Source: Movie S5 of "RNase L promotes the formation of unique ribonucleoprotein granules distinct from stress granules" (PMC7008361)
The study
The authors use human cell lines to ask how RNase L, an antiviral endoribonuclease activated by double-stranded RNA, relates to stress granules, cytoplasmic RNA-protein assemblies that contain G3BP1. They compare wild-type cells with RNase L knockout (RL-KO) cells.

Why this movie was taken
Cells were first given pateamine A, an eIF4A inhibitor used to induce stress granules, and then transfected with poly(I·C), a double-stranded RNA mimic. The cells are probably RL-KO U-2 OS cells expressing GFP-G3BP1 (green, marks stress granules); a companion movie shows wild-type cells. The file has no descriptive caption, so the genotype, cell line and marker are inferred from the text and frames. Live spinning-disk confocal imaging, single panel, green only. The printed clock runs from 0 to 175 min over 36 frames, about 5 min apart; how 0 min relates to poly(I·C) addition is not stated. Scale bar 15 µm.

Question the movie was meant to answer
What happens over time to the number, size and shape of the green G3BP1 foci in these cells after poly(I·C)?

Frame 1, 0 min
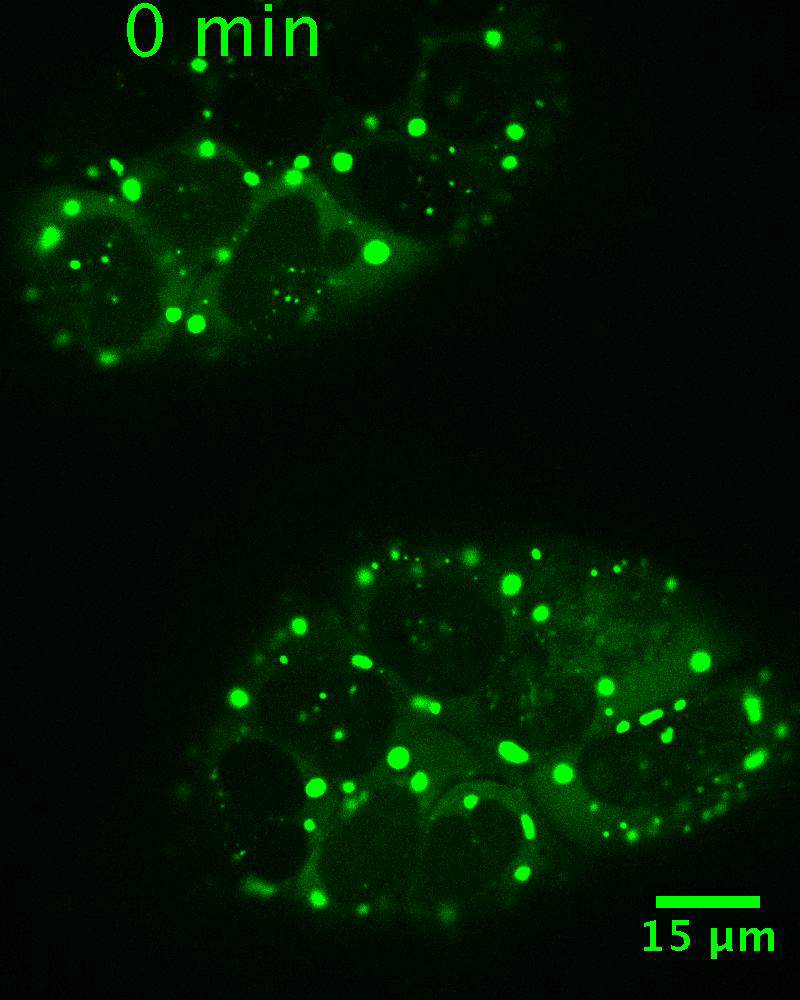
Stress granules have already assembled throughout these cells. Pateamine A disables eIF4A, so translation initiation fails, ribosomes run off, and the exposed mRNA is gathered by G3BP1, which in other work acts as an RNA-crosslinking switch for condensation. Here GFP-G3BP1, the inferred marker, is concentrated in many bright cytoplasmic foci, while a weaker haze between them shows that a soluble pool remains. The nuclei exclude most of the protein and appear as dark ovals. The tiny foci overlying them probably sit in thin cytoplasm above or below the nucleus.

The largest granules are smooth, nearly round and about 3–4 µm across, which suggests liquid-like bodies that have grown and coalesced. Others are elongated along the nuclear edge or paired, perhaps caught fusing or squeezed into narrow cytoplasm.

Poly(I·C) adds the second challenge. Double-stranded RNA normally makes OAS enzymes synthesize 2-5A, which activates RNase L to cut cellular RNA, the granules' scaffold; it can also activate PKR, which represses initiation further. If these cells are knockouts, as seems likely, the movie tests what preformed granules do under dsRNA when RNase L cannot cut that RNA. One frame cannot show whether poly(I·C) has acted yet.

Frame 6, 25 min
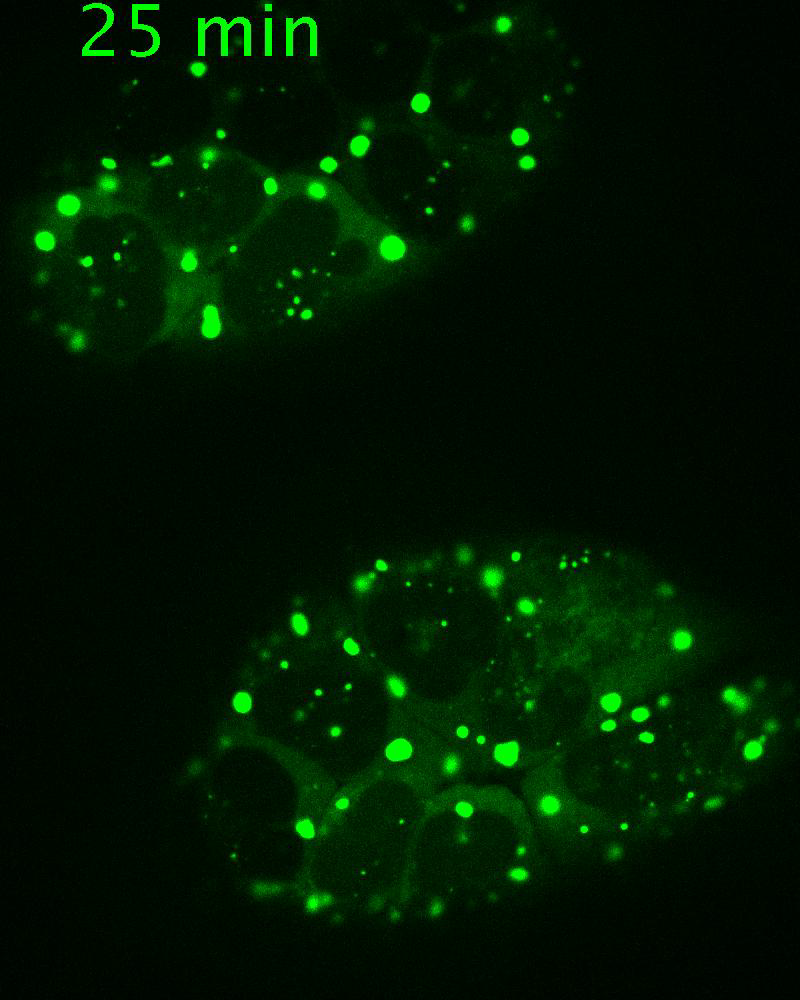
Individual stress granules are fusing, and nothing is dissolving. Beside a nucleus in the upper cluster, two neighbouring granules have met and form a dumbbell. In the lower cluster, a small granule touched a large perinuclear one at 20 min, and by 25 min a single broader oval remains. A rod lying along a nuclear edge has shortened into a compact body. Rounding and merging within minutes support the earlier liquid-like reading: surface tension rounds the drops once motion in the cytoplasm brings them together.

Fusion has not yet thinned the population: about 110 foci are visible in the focal plane, as at 0 min. Many small granules along the margin of the cell with the rod are no longer seen, but no large neighbour there grew to match, so they more probably left the focal plane than were absorbed.

The diffuse GFP-G3BP1 haze stays similar, so there is no sign of wholesale release from granules. Continued fusion fits an RNA scaffold left largely intact, as expected without RNase L, but dsRNA signalling may simply not have begun, so this interval cannot separate the two.

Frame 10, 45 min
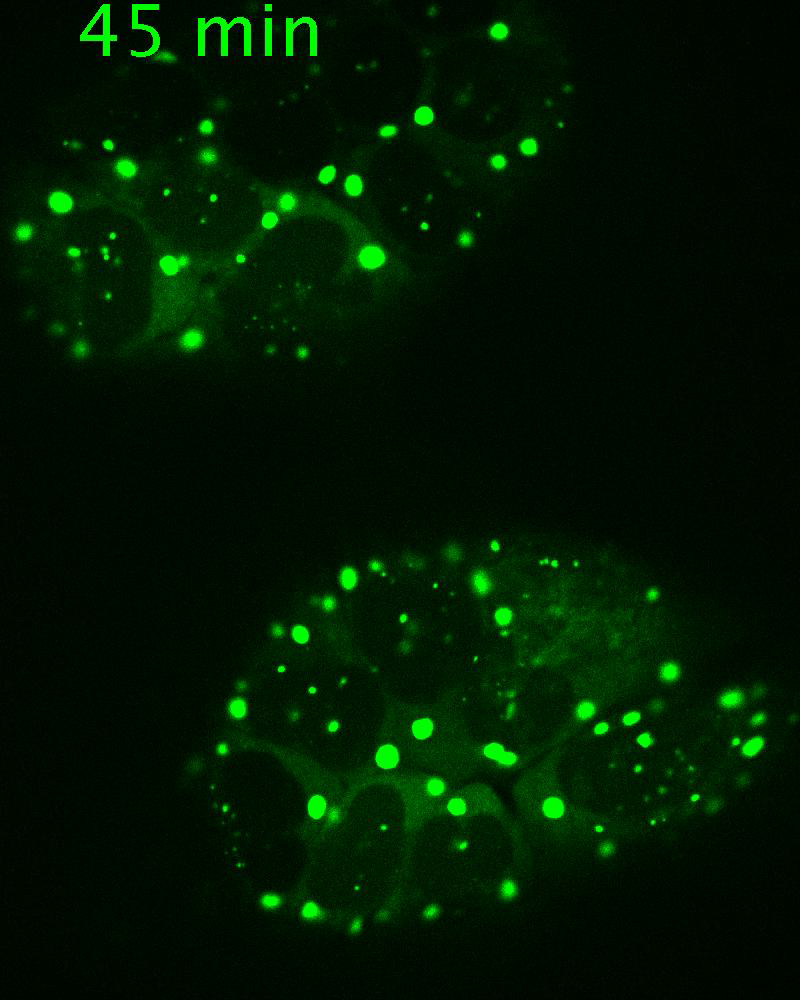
The stress granules continue to relax and round up, with no sign of dissolving. The dumbbell in the upper cluster became a single compact granule by 30 min and stayed one through 45 min, so its fusion finished within about 5 min. In the lower cluster, the oval perinuclear granule and an elongated neighbour both became nearly round, as surface tension would drive in a liquid-like body.

Contact does not always lead to fusion. Two granules beside a nucleus in the upper cluster met around 35 min, slid past each other and remained distinct at 45 min. They probably lie at different depths or in adjacent cells separated by membrane. A two-lobed body in the lower cluster is also still unresolved.

Small foci over one upper nucleus became fewer and fainter, but focus drift could explain this local change. Large granules persist in both clusters and the cytoplasmic haze is little changed, so there is no evidence yet that their RNA scaffold is being destroyed, though dsRNA signalling remains unconfirmed.

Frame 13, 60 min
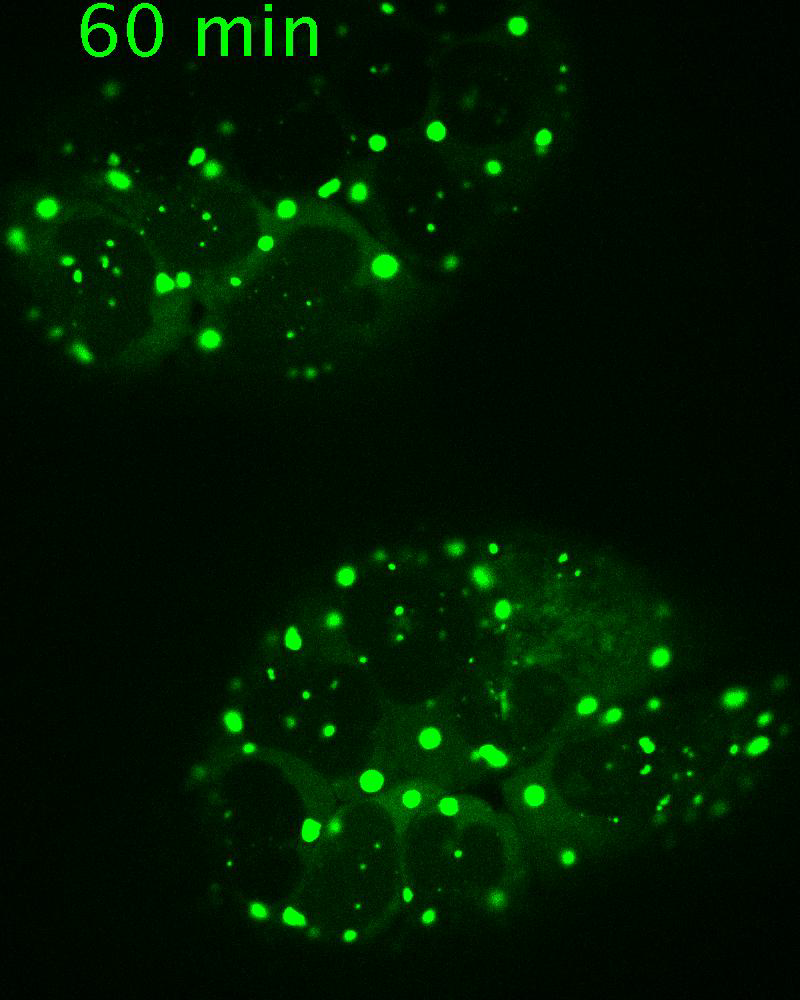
The stress granules persist and keep meeting, but contact does not always give quick fusion. In the lower cluster, the two-lobed body between nuclei looks like a thicker rod by 55 min and is still elongated at 60 min, with a faint bump on one side. One lobe is dimmer and blurrier than the other at 50 min, so it may be two granules overlapping at different depths rather than one slowly relaxing drop. Several peripheral granules have also become pear-shaped or lobed, and a rod has formed beside a nucleus in the upper cluster, probably from new contacts. Slow relaxation from a more viscous RNA-protein network is possible for these, but confinement or overlap in depth could look the same.

The large perinuclear granules remain round and bright. The upper-cluster pair that slid past each other has moved further apart, confirming that they never fused. Tiny foci have thinned over one upper nucleus, by merging or leaving focus. Without a clear rise in diffuse GFP-G3BP1, nothing suggests dissolution or wholesale fragmentation of the granules, consistent with absent RNase L activity but not proof of it.

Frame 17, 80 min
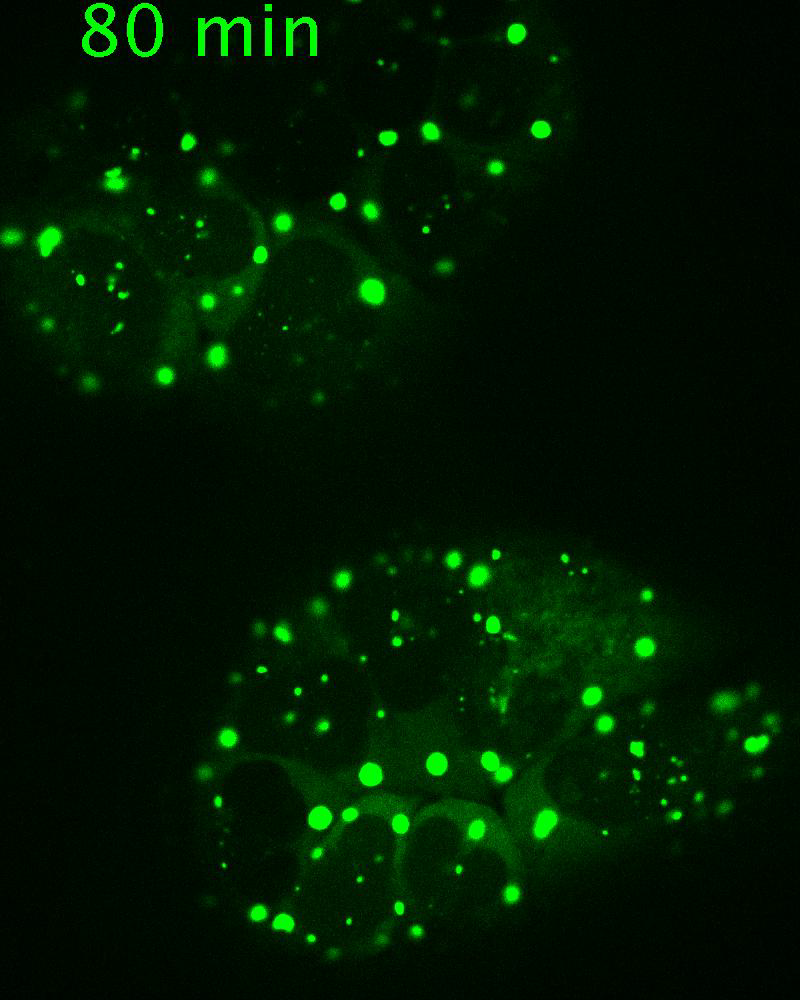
The stress granules keep fusing as liquid-like bodies and still show no sign of dissolution. In the lower cluster, a lobed perinuclear granule lengthened at 65 min, became oval by 70 min and was almost round by 75 min; the rod beside a nucleus in the upper cluster rounded by 80 min. Relaxation over roughly 10–20 min is slower than the first dumbbell's, but it does finish, so these granules have not set solid. New contacts keep forming: by 80 min a large granule in the lower cluster has become elongated just as its smaller neighbour disappeared, probably an early fusion.

The thick rod between lower nuclei resolved into two granules by 80 min, one sharp and one blurred, so they lie at different depths and had not merged.

Merging does not shrink the population, which stays near 110–120 visible foci. The area they cover in the focal plane is about 15% larger than at 0 min while the GFP-G3BP1 haze has not risen, so granules are probably still recruiting protein. That suggests granule RNA still supports condensation, as expected without RNase L, though dsRNA signalling remains unconfirmed.

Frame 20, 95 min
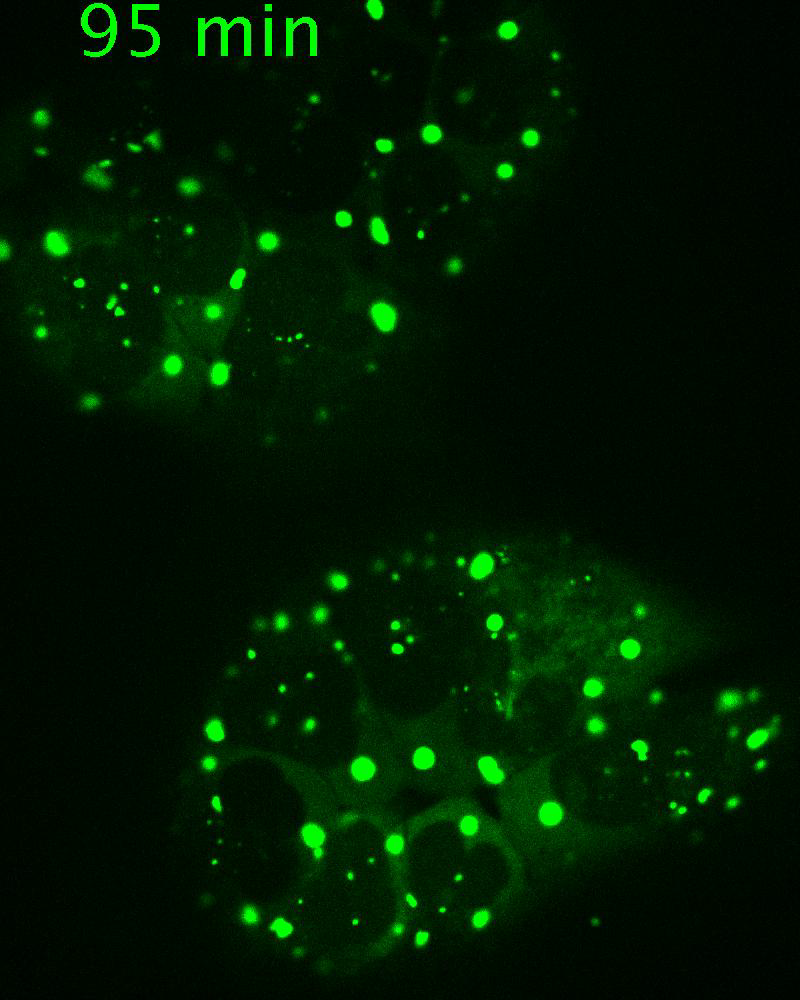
The stress granules are still fusing and rounding like viscous liquid drops. In the lower cluster, the elongated granule flagged at 80 min was almost round by 85 min, supporting the early-fusion reading. At that cluster's upper edge, two neighbours met as a rod at 90 min and relaxed to one larger oval by 95 min. In the upper cluster, two granules between nuclei gave way to one by 85 min, probably by merging, and the largest granule gained a bump at 90 min that it had largely absorbed by 95 min.

The two granules between lower nuclei, at different depths at 80–85 min, came into the same plane and joined into a two-lobed body at 90–95 min, perhaps now coalescing. A small neighbour of a large perinuclear granule vanished by 90 min, leaving faint haze, so it may have defocused rather than fused.

Large granules stay bright and the haze does not rise. In the companion movie, presumably wild-type cells on the same clock, granule area roughly halves between 80 and 95 min while diffuse G3BP1 increases. The dsRNA response has therefore probably had time to begin, and these granules resist it, consistent with an uncut RNA scaffold.

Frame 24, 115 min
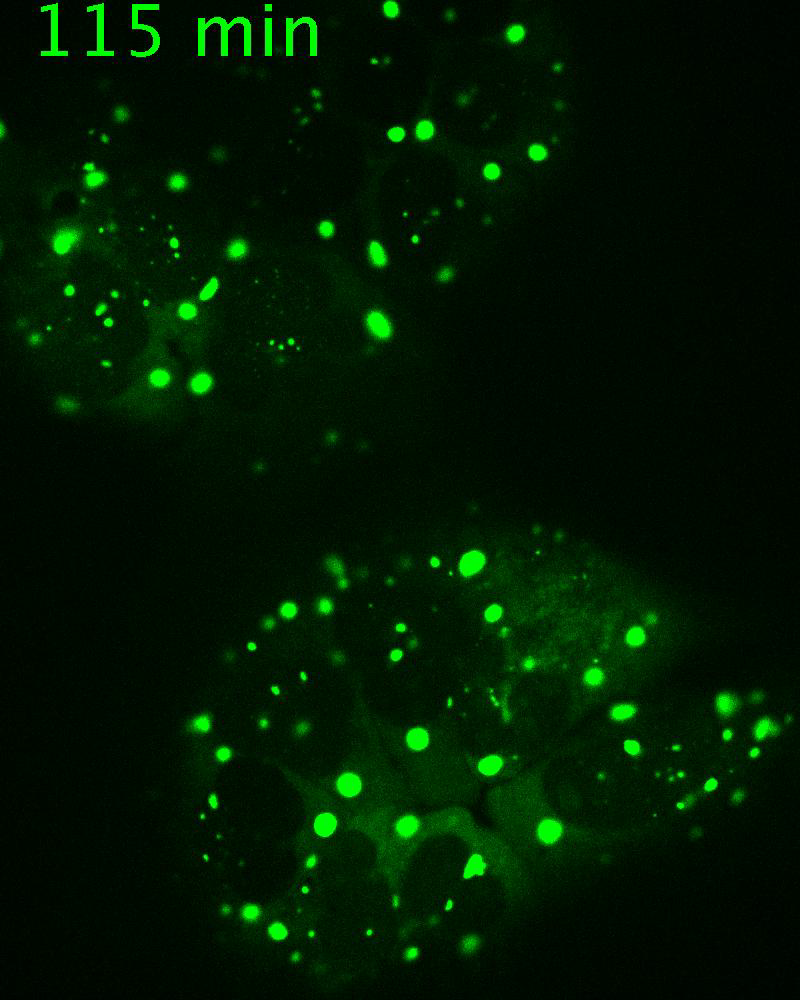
The stress granules still behave mostly as slow, viscous drops, but one now loses its round shape. Between lower nuclei, the two-lobed body became a compact oval by 100 min and was nearly round at 105 min, so these granules did coalesce, about 15 min after joining. A nearby perinuclear granule met a smaller body at 105 min and formed one rounded granule by 115 min.

The exception was round at 95 min, flattened along its nuclear edge at 100 min, then became angular and remains jagged at 115 min, beside a furrow between two nuclear lobes or overlapping nuclei. Squeezing between nucleus and plasma membrane, cytoskeletal pulling or incomplete fusion could explain this; local stiffening is possible but unproven. Nothing shows it fragmenting.

More tiny foci appear over one upper nucleus from about 105 min, without visible loss of large granules, so a focus shift or new small assemblies are likelier than breakup. In the presumed wild-type companion, every granule wider than about 2.3 µm is gone by 110 min; here about 40 remain, without a rise in diffuse G3BP1. Their persistence fits an uncut RNA scaffold.

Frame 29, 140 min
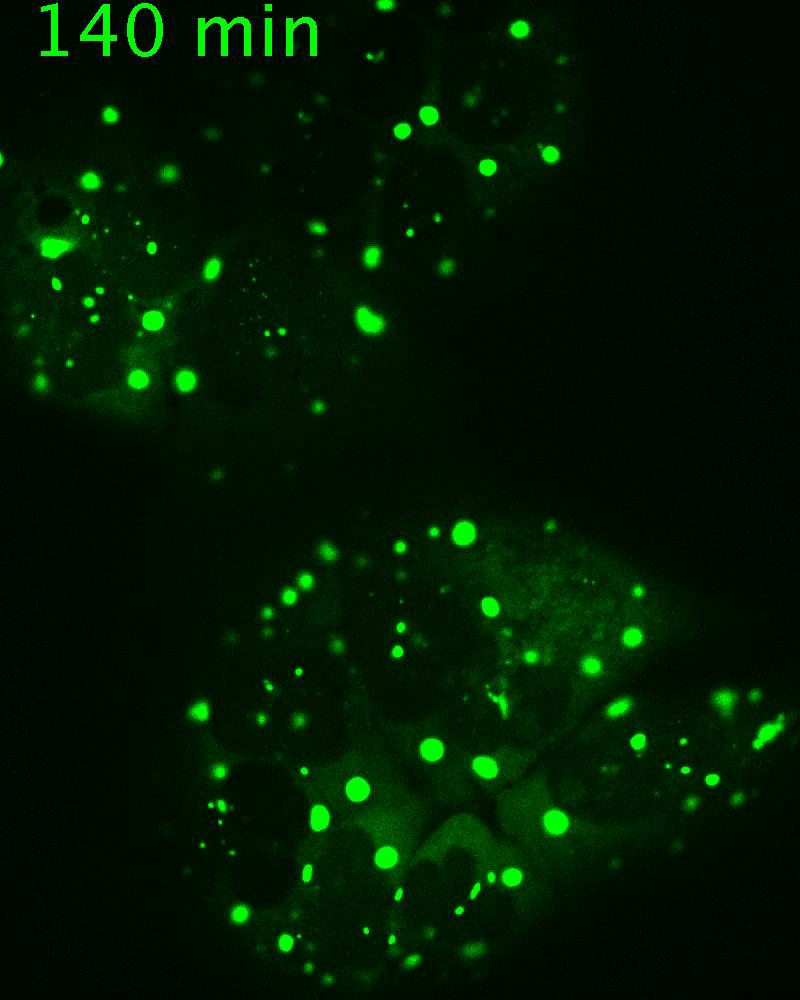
The stress granules still flow and fuse, but one has now been stretched and pinched apart. The jagged granule between the lower nuclei lengthened along its nuclear edge by 120 min, into the furrow between two nuclear lobes or overlapping nuclei, then narrowed into a broad head and thin tail. By 130 min they had separated, and by 140 min the head was round, with several small bodies trailing along the edge; one of these was already there, separate, at 115 min. The head's rounding argues against lasting stiffening; squeezing in the furrow or cytoskeletal pulling, followed by capillary pinch-off, is likelier. RNA cleavage should affect many granules, not just one.

Elsewhere fusion continues. A perinuclear granule lengthened and became lobed by 130 min, probably from fusion, then was round by 140. In the upper cluster, a rod and its round neighbour gave way to one body by 125 min. A few granules remain bent or irregular, probably from confinement or recent contact. With about 40 large granules persisting and no rise in diffuse GFP-G3BP1, the RNA scaffold appears intact, as expected without RNase L.

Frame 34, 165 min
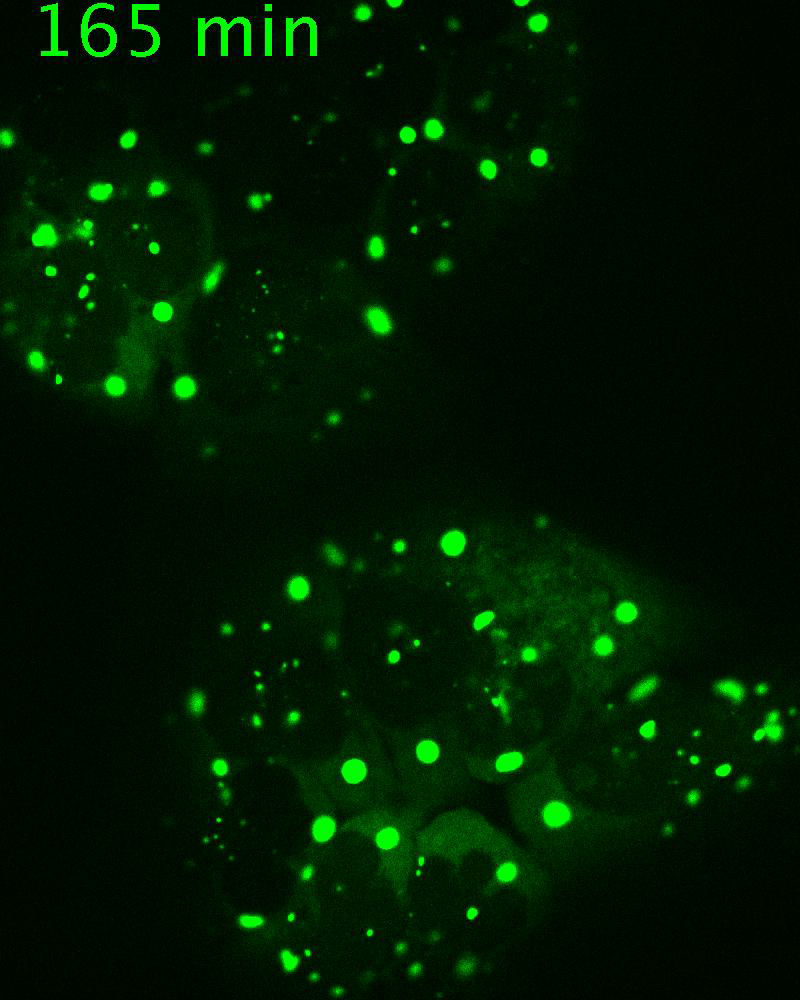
The stress granules are still fusing, and the one that was pinched apart has partly healed. The trailing body nearest its round head was taken up, giving a pear shape at 145 min that rounded by 150. The remaining bodies along the nuclear edge, one of which predated the stretching, drew into a rod and then one compact body by 165 min. That recovery supports mechanical stretching and pinch-off, since material whose RNA had been cut would probably not re-coalesce so readily.

Along the lower cluster's margin, the two larger granules of a row merged into one oval by 145 min that later rounded, while their small neighbours stayed apart. A small granule at the opposite side merged with its larger neighbour by 155 min. Two round perinuclear granules instead elongated after 155 min without an obvious partner, probably squeezed in thin cytoplasm. A branched body between nuclei does not round, so confinement, attachment or local stiffening remains possible there.

Large granules persist amid largely unchanged GFP-G3BP1 haze, consistent with RNA scaffolds spared by missing RNase L, though poly(I·C) signalling itself remains unseen in these cells.

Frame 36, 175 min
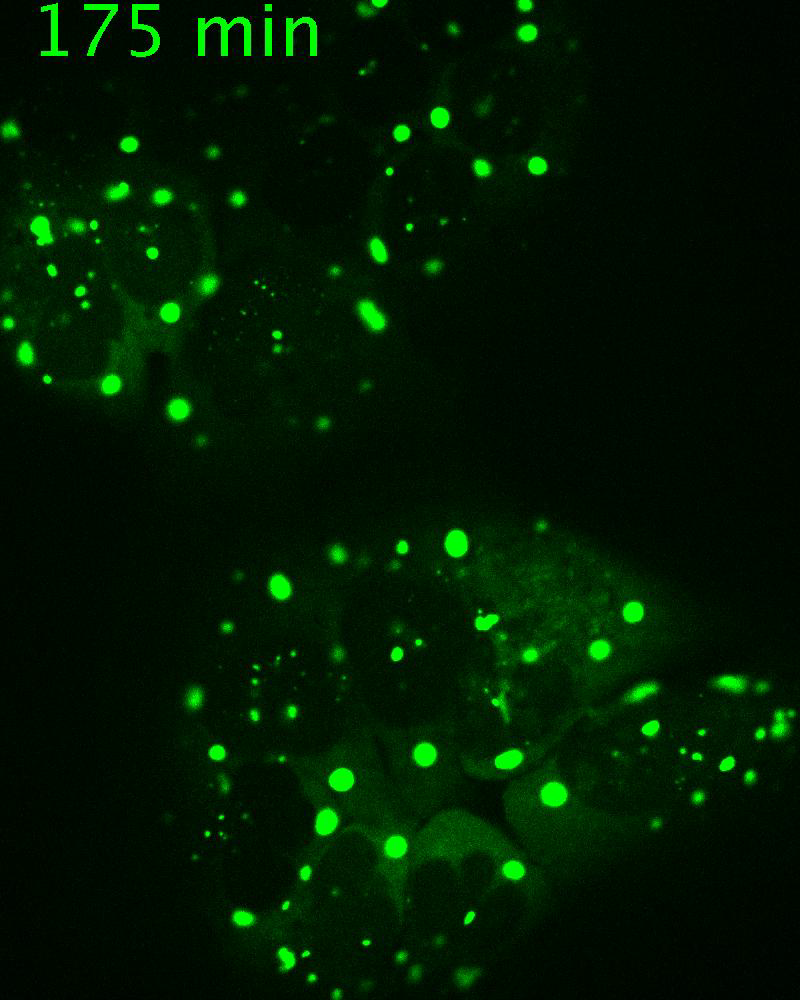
The stress granules finish the movie still large, bright and liquid-like. In the upper cluster, a granule and its small neighbour between cells gave way to one round body by 170 min, probably by fusion, and a rod near a nuclear edge shortened by 175. Large granules near the lower nuclei drew close at 170 min and stayed separate, perhaps kept apart by a cell boundary or depth. Not every granule relaxes: one along a nuclear edge became lobed, probably from new contacts or pulling, and the branched body barely changed, so local confinement or stiffening remains possible.

Over 175 min the visible foci stayed near 110–120, but their area in the focal plane grew by about 30%, without a collective switch to dissolution or small, uniform bodies. In other work, RNase L disassembles preformed stress granules and leaves small G3BP1 bodies (PMC9058542). The presumed wild-type companion shows that outcome: its foci are all under 2 µm by the end and its diffuse G3BP1 has risen. The contrast supports an uncut RNA scaffold in knockout cells, provided the genotypes are as inferred and this dish received effective poly(I·C).

